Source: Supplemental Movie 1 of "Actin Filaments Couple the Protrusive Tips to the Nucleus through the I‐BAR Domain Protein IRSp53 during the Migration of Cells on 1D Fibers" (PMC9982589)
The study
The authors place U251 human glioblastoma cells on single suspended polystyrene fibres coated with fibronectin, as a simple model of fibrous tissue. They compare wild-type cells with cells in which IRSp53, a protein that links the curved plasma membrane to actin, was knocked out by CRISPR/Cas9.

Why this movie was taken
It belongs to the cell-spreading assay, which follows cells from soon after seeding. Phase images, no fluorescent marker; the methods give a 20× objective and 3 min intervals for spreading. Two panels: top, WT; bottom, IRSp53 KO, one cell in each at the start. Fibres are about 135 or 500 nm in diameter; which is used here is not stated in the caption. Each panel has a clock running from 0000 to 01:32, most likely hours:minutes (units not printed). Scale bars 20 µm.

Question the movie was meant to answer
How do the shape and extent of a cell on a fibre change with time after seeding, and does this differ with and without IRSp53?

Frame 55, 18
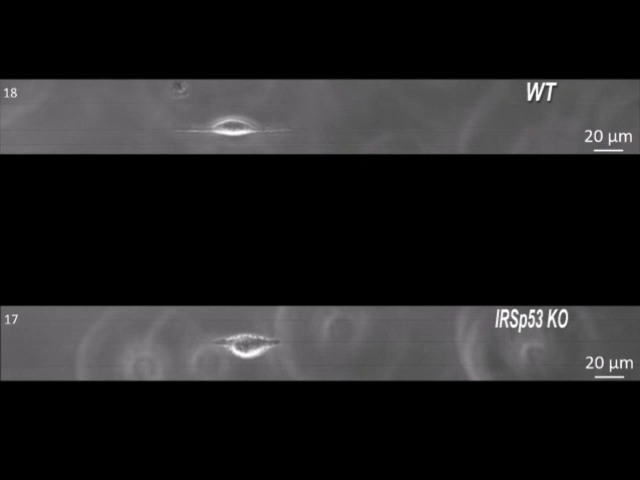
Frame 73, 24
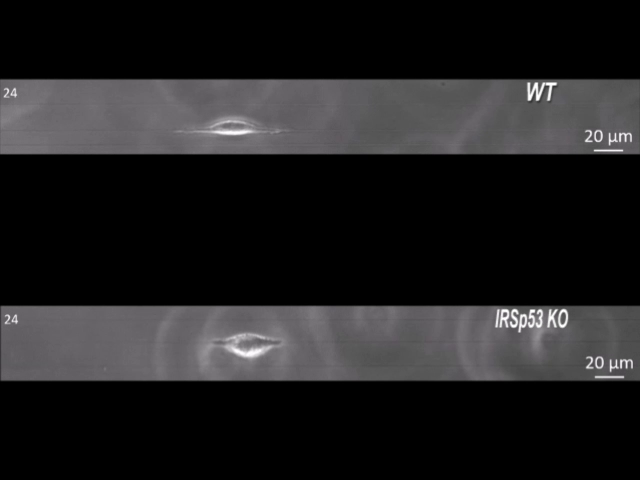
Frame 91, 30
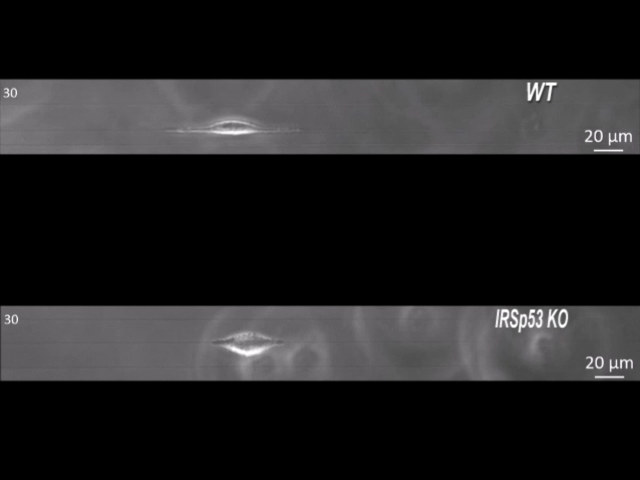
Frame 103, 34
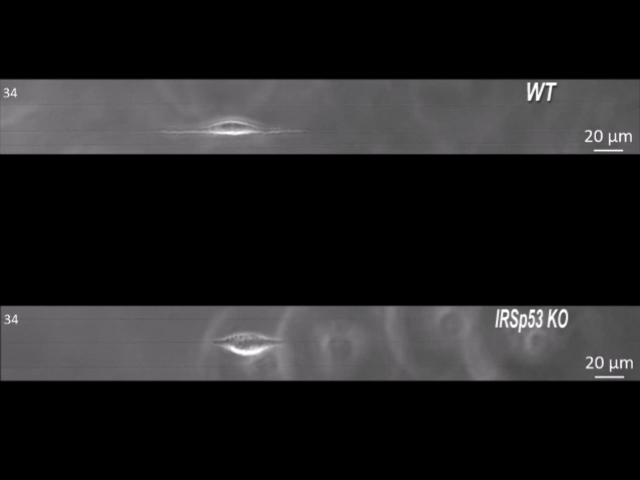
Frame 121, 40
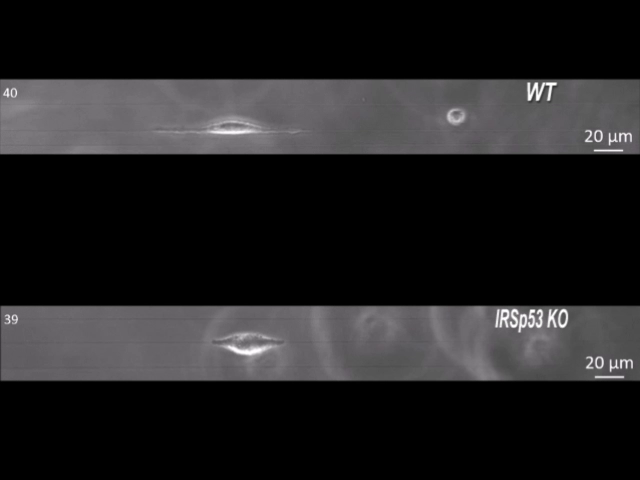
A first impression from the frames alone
KO tips resume extending only after the body has come to straddle the fibre evenly. Seen: from clock 18 to 48 the KO body shifts from hanging on one side to nearly equal depth on both sides at almost constant height, while the tips gain only a few micrometres (about 45 to 52 µm). Once the outline is symmetric, the tips make their largest gain since clock 10 (about 52 to 58 µm by 57, then 62 µm by 01:08). Inference: wrapping or centring on the fibre may permit further extension, for example by forming adhesions around the circumference or freeing membrane held in the one-sided pouch. IRSp53 loss might then delay wrapping first and extension second. This order occurs once in one cell and may be coincidence; rolling could also give the centring.

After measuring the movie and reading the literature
Knockout cell's ends pause, then advance again
In one glioma cell lacking IRSp53, the two ends stop advancing along a thin fibre for about 16 minutes and restart at about the time the body becomes centred, but which came first cannot be settled, and the one normal cell in the movie grew much longer without becoming centred.

What cannot be shown comes first. The claim that centring lets the tips resume needs more knockout cells, 3D imaging of wrapping and IRSp53 re-expression during spreading. None is available: this movie has one spreading knockout cell, none of four other movies opened has another on a single fibre, and the rescue figure has no spreading panel. The order itself is also unresolved. The outline becomes even at 42-44 min and the tips restart at 46 (43-49), but an error of half a pixel in the reference moves the crossing to 48 min, after the restart.

What is seen, in 1 of 1 knockout cell, is a real pause. Over 47 time points 2 min apart, length rises from 33 to 46 µm in 20 min, creeps at 0.04 µm/min from 30 to 46 min, then grows at 0.54 µm/min until 64 min. Both ends contribute, though the restart time of each alone is loose. Meanwhile the body moves from one side of the fibre across it.

Centring is a poor gate for extension. Most of it happened early: 3.8 µm of offset went in the first 20 min while the cell lengthened by 12.8 µm; only about 1.2 µm, less than two pixels, went during the pause. The body then passes through centre and ends displaced to the other side. A second pause follows, and a weaker speed-up near 70 min occurs with the body already past centre. The one wild-type cell stays mainly on one side yet reaches about 168 µm, as Fig 1A also shows for apparently the same cell. It too moved partly toward the fibre early on, so shape and growth are related in both cells. Migrating knockout cells in Movie 6, judged by eye, also have long protrusions from a mainly one-sided body.

I infer that the round cell flattens or rolls across its fibre while weakened protrusions advance in bouts. The paper reports greater growth-phase fluctuation in knockout protrusions, but in a different assay, and I could not measure wild-type pauses because the trackers failed. A shared trigger remains possible; nothing here tests it.

The parts of the paper I read do not discuss body side or its timing. Theory describes vesicles that hang on thin fibres, and earlier single-fibre spreading was described in phases. What is left as new is a single-cell description. Tracking offset and length in the authors' 20 cells per condition would decide whether any order exists.

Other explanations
1. Centring or wrapping permits extension in KO (reader), about 5%. For: nominal zero crossing 42-44 min, restart 46-48. Against: order reverses with a 0.5 px reference error; fastest growth when most one-sided; WT extends uncentred. Wrapping itself is neither seen nor excluded in 2D phase.
2. Shared whole-cell trigger (tension, membrane supply, contractility) acting on body and tips, about 15%. For: near-coincident tip restarts and an upper-edge rise of about 1.9 µm between 40 and 50 min. Against: no marker, one event, tip restart times have wide limits.
3. Rolling, gravity or flow moving the body independently of the tips: one form of the best explanation for the centring. The drift past centre suits it; it cannot be separated from wrapping here.
4. Measurement artefact for the whole pattern, about 5%. The pause is real because tips are sharp and acquisitions continue; the exact moment of symmetry is limited by halo and pixels.

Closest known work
Nearest opened: PMC9982589 (source; passages and figures as listed): same cells, slow and fluctuating KO protrusion; no offset analysis. PMC10497540 (Sadhu 2023; opened by passage search): model vesicles can stay 'hanging' on a thin fibre because wrapping costs bending energy, and leading edges coil on round fibres; not timing of body centring against tip restart. PMC9443471 (opened, single-fibre section): C2C12 cells spread on one fibre in 'phases', with adhesion clusters at the poles; no pause or centring sequence in the passages read. PMC10711657 (not opened, search result only): IRSp53/Eps8 drives linear actin in tunnelling nanotubes. Left as new: only the description of one KO cell drifting across its fibre around a pause in tip growth; searches found no match.

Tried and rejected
Held frames as the cause of the pause: rejected, acquisitions continue every 2 min. Fibre drift: rejected for 30-64 min, position stable to about +/-0.5 px, though that still limits the timing of symmetry. Lagged correlation as proof of order: rejected. WT tip tracking: the contrast tracker drops out intermittently after 64 min (112 µm at 68, 97 at 88), and a second, path-based tracker locked on the body and gave 21-36 µm where long tips are visible; it failed its own positive control and its 'pauses' are discarded. WT length therefore rests on the longest detections and on images. Movie 6 automatic offsets jumped between cell edge and fibre and are not used; its cells are described by eye only.

